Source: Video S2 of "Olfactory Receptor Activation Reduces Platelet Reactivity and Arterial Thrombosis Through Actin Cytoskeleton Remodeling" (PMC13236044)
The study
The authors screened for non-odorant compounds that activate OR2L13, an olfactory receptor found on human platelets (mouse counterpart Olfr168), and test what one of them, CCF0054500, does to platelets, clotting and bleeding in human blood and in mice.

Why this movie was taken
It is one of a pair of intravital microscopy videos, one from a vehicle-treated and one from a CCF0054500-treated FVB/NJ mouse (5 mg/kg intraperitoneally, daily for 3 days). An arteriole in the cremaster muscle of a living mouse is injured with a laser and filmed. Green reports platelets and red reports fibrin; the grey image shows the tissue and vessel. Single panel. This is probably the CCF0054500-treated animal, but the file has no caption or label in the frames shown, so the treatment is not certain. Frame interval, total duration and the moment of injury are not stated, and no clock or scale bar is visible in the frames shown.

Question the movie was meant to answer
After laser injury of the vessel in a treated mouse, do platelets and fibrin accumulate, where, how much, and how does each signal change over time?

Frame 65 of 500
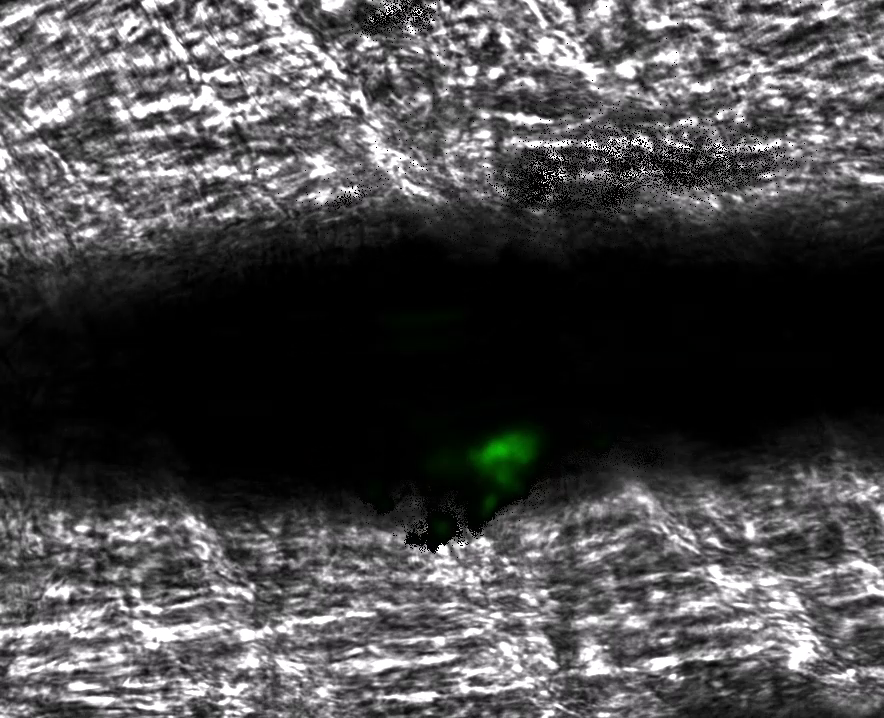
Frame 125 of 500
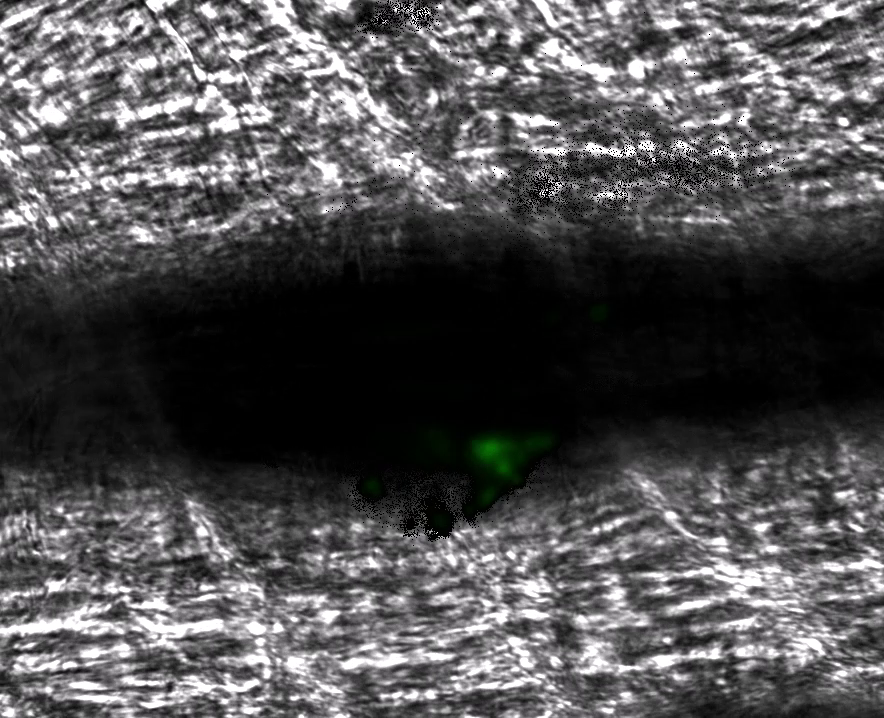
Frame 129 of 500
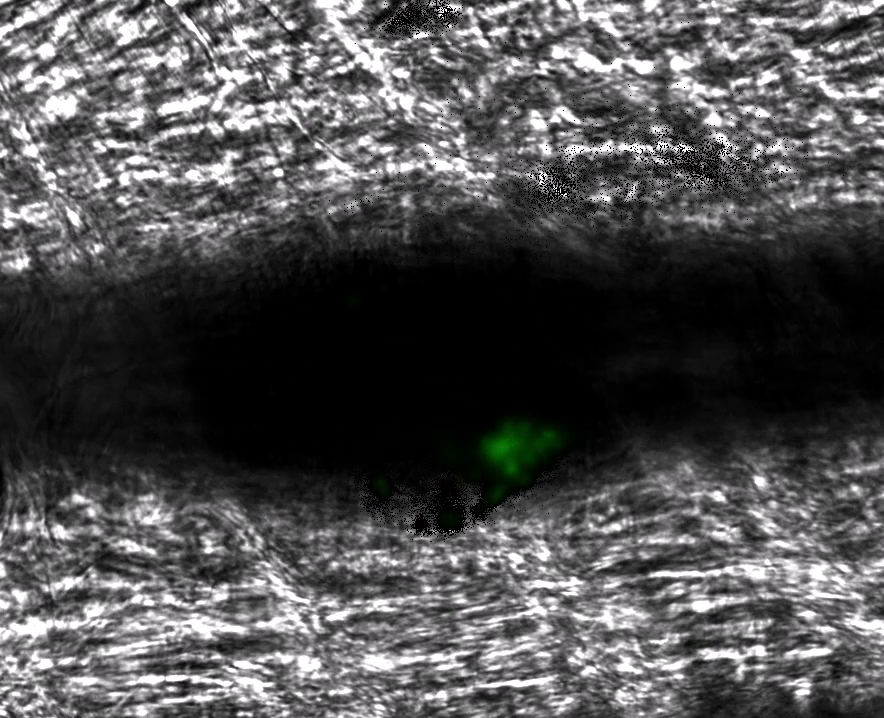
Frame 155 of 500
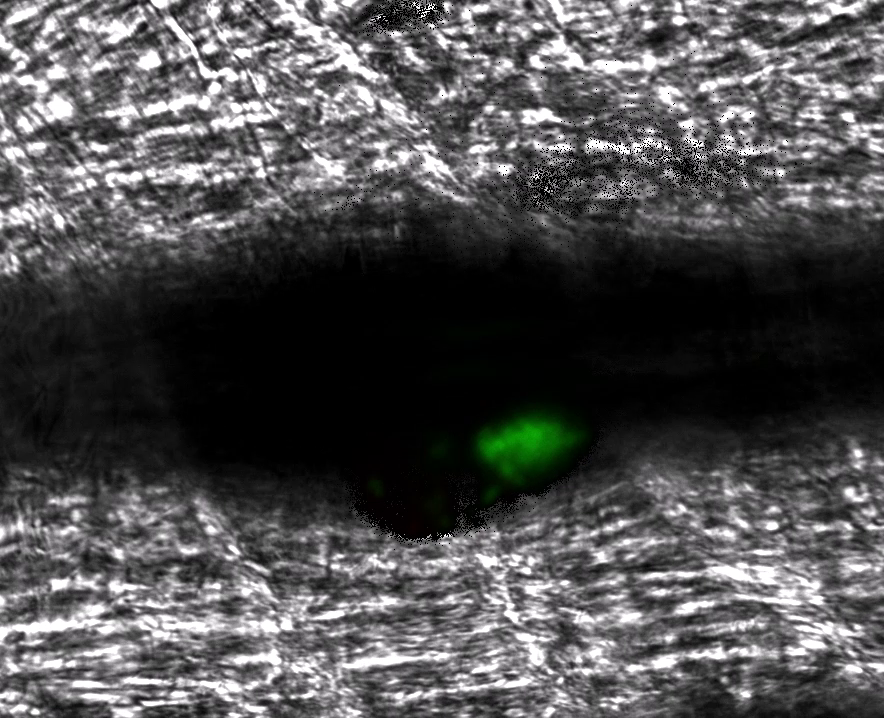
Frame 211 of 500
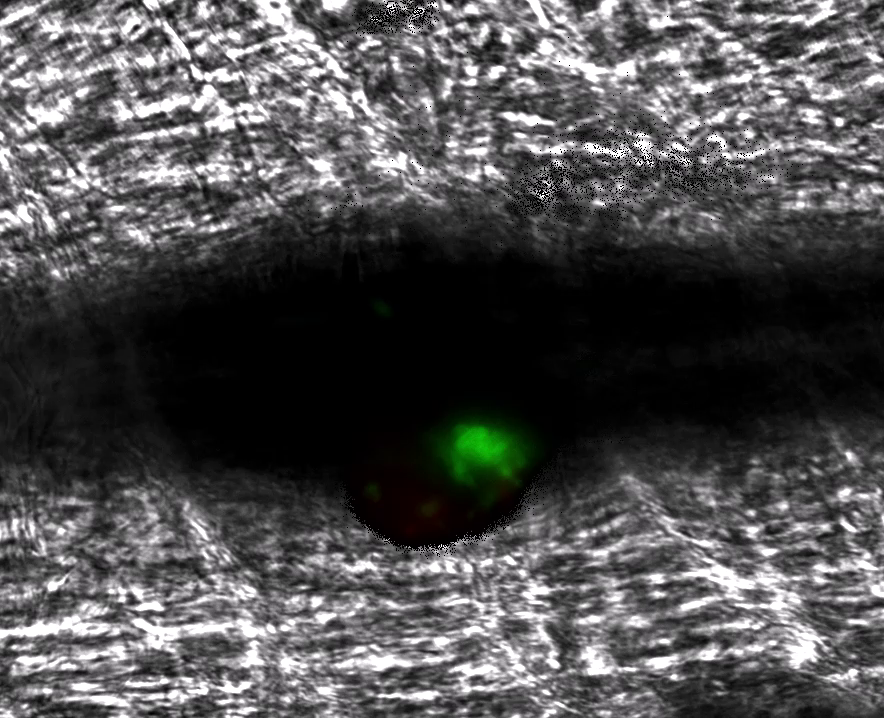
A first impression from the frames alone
Repeated loss of the downstream platelet lobe while an anchored remnant survives. Seen: a lobe grows on the downstream side and is then lost, usually in one step (about frames 48, 91, 168, 264 partly, 279 and 315, then over a few frames by 340). A narrowing neck precedes several losses and the surrounding muscle barely moves. Losses take about half to two-thirds of the platelet signal in the larger cycles. The paired movie, as compared in the summary, shows no abrupt lobe loss. Established: some embolisation is normal in this model, and low thrombin or weak αIIbβ3 signalling can increase it. Inference: recruitment is intact but cohesion at the core-lobe junction is poor, so a compound that restrains platelets could act on stability more than on adhesion. One vessel cannot show this.

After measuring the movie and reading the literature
One treated clot repeatedly sheds its platelet tail
In one blood vessel of a mouse probably given the drug, the platelet clot lost part of its downstream tail to the bloodstream eight times while an anchored piece and the fibrin stayed, but a single control clot also lost platelets in a different way, so the drug cannot be named as the cause.

Whether the drug causes this shedding is untested: there is one treated and one control vessel, and the one size-matched comparison I could run did not separate them.

What is seen is clear. From about 17 s, platelets in the treated-labelled vessel collect at the injured wall and extend downstream as a lobe. The lobe is lost, wholly or partly, eight times. Three losses (frames 91, 168, 279) take 53-64% of the signal and finish within one 0.5 s frame; five take 12-39%. The first reader's 'half to two-thirds' therefore fits three of eight. Five losses follow a neck or stretched lobe. Muscle stays sharp, an anchored remnant persists and fibrin falls in none of eight. Drifting fragments are seen in three episodes, two matching listed losses. Detachment is the sensible reading, although the largest fragments left between frames and were not seen in flight.

The control is less clean than first described. It kept a necked downstream lobe until it rivalled the treated clot's whole peak. Yet it shed three tips of about 1-2%, and lost 17% of its signal over frames 284-306, in absolute terms nearly as much as all eight treated losses together. That decline runs along the lumen-facing rim, without a departing lobe. It passed through the treated size range in only 29 frames, and about half of such windows in the treated movie are loss-free too. Injected losses showed that only the three largest treated steps would reliably stand out in the control trace.

The inference that recruitment is intact fails in this pair. Platelets accumulate several times more slowly between losses, and restoring all shed material reaches about a quarter of the clipped control peak, if both videos share one display scale.

Weak cohesion would fit the paper's poor clot retraction and disrupted actin. Ordinary variation, late fibrin and different flow remain open.

Figure 4 gives stills, medians, AUC and injury length, without emboli or individual traces; the text passages and supplements consulted do not mention in vivo emboli. The behaviour is known: a diYF mutant clot in the same model stays small and sheds continuously, and DiYF thrombi are loose and wash away. What is new is only one vessel under a probable OR2L13/Olfr168 agonist. Counting step losses in the existing 60 raw traces would decide whether it matters.

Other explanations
1. Ordinary embolisation of this model or chance vessel differences: about 45%, the leading rival on cause. For: n=1 per arm; non-discriminating size-matched test and vehicle 17% decline; wide overlap of injuries in Figure 4C and a dip in the vehicle median.
2. Late or low local fibrin/thrombin: about 15%. For: detectable red starts near frame 165-170, after the 48 and 91 losses; in vehicle red (110) precedes the main platelet rise (135). Against: losses at 264 and 279 occur with red present, though red is upstream/at the wall, not in the lobe. Onset depends on display threshold.
3. Different flow, wall shape or injury: about 15%. Dark band widens in treated and narrows in vehicle, but brightfield contrast changes, so shear cannot be read. Not excluded.
4. Focus change or lobe swinging out of plane as the whole explanation: about 3%. Muscle stays sharp and fragments are seen; no z-stack, so it is not excluded for every single event.

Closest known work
Nearest: PMC10771506 (opened in passages): same mouse cremaster laser model; the diYF clot (β3 signalling mutant) grows smaller, then sheds emboli continuously while wild type builds a larger plug. Same behaviour; genetic cause, one case each. 
PMC5576334 (opened): DiYF thrombi are loose and wash away, with poor clot retraction; growth near normal; no olfactory receptor agonist. 
PMC9604507 (opened): review listing many gene defects with disaggregation or embolisation. 
PMC9057618 (opened): earlier OR2L13 paper; passages read give no embolus result. 
PMC2853564 (abstract only): P2Y12 stabilises shear-dependent thrombi. 
Left as new: only the setting, one vessel from a mouse probably given an OR2L13/Olfr168 agonist. Two searches found no such report.

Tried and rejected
- Duplicates, defocus and muscle shift as causes: not supported.
- Relative detector on vehicle found 0 losses over 15%, but it is blunt on a large clot. Positive control: treated-sized losses injected into the vehicle plateau were told from its own largest step in 98-100% of trials at 3.6e5-5.1e5 units (as at 264, 168, 279), 52% at 2.6e5 (as at 91), 12% at 1.9e5 and 2-3% at 5.4e4-7.5e4 (as at 48, 315, 401). So vehicle absence is shown only for the three largest in absolute size.
- Against the reading: vehicle's largest 3-frame step is 3.1e5 (frame 297), above the treated loss at 91, and it falls 1.44e6 over 284-306 with in-focus muscle and a shift of about 1 px. Frames show a shrinking rim, not a departing lobe; erosion, compaction or fluorescence change cannot be separated.
- Vehicle frames 351-356 fall 0.27e6, diffusely, with slight loss of sharpness (6.2 to 5.8).
- Shedding alone explains the small clot: rejected for this pair if display scales match.
- Diameter/shear: unusable. Summed gains as recruitment: not used, noise inflates them.

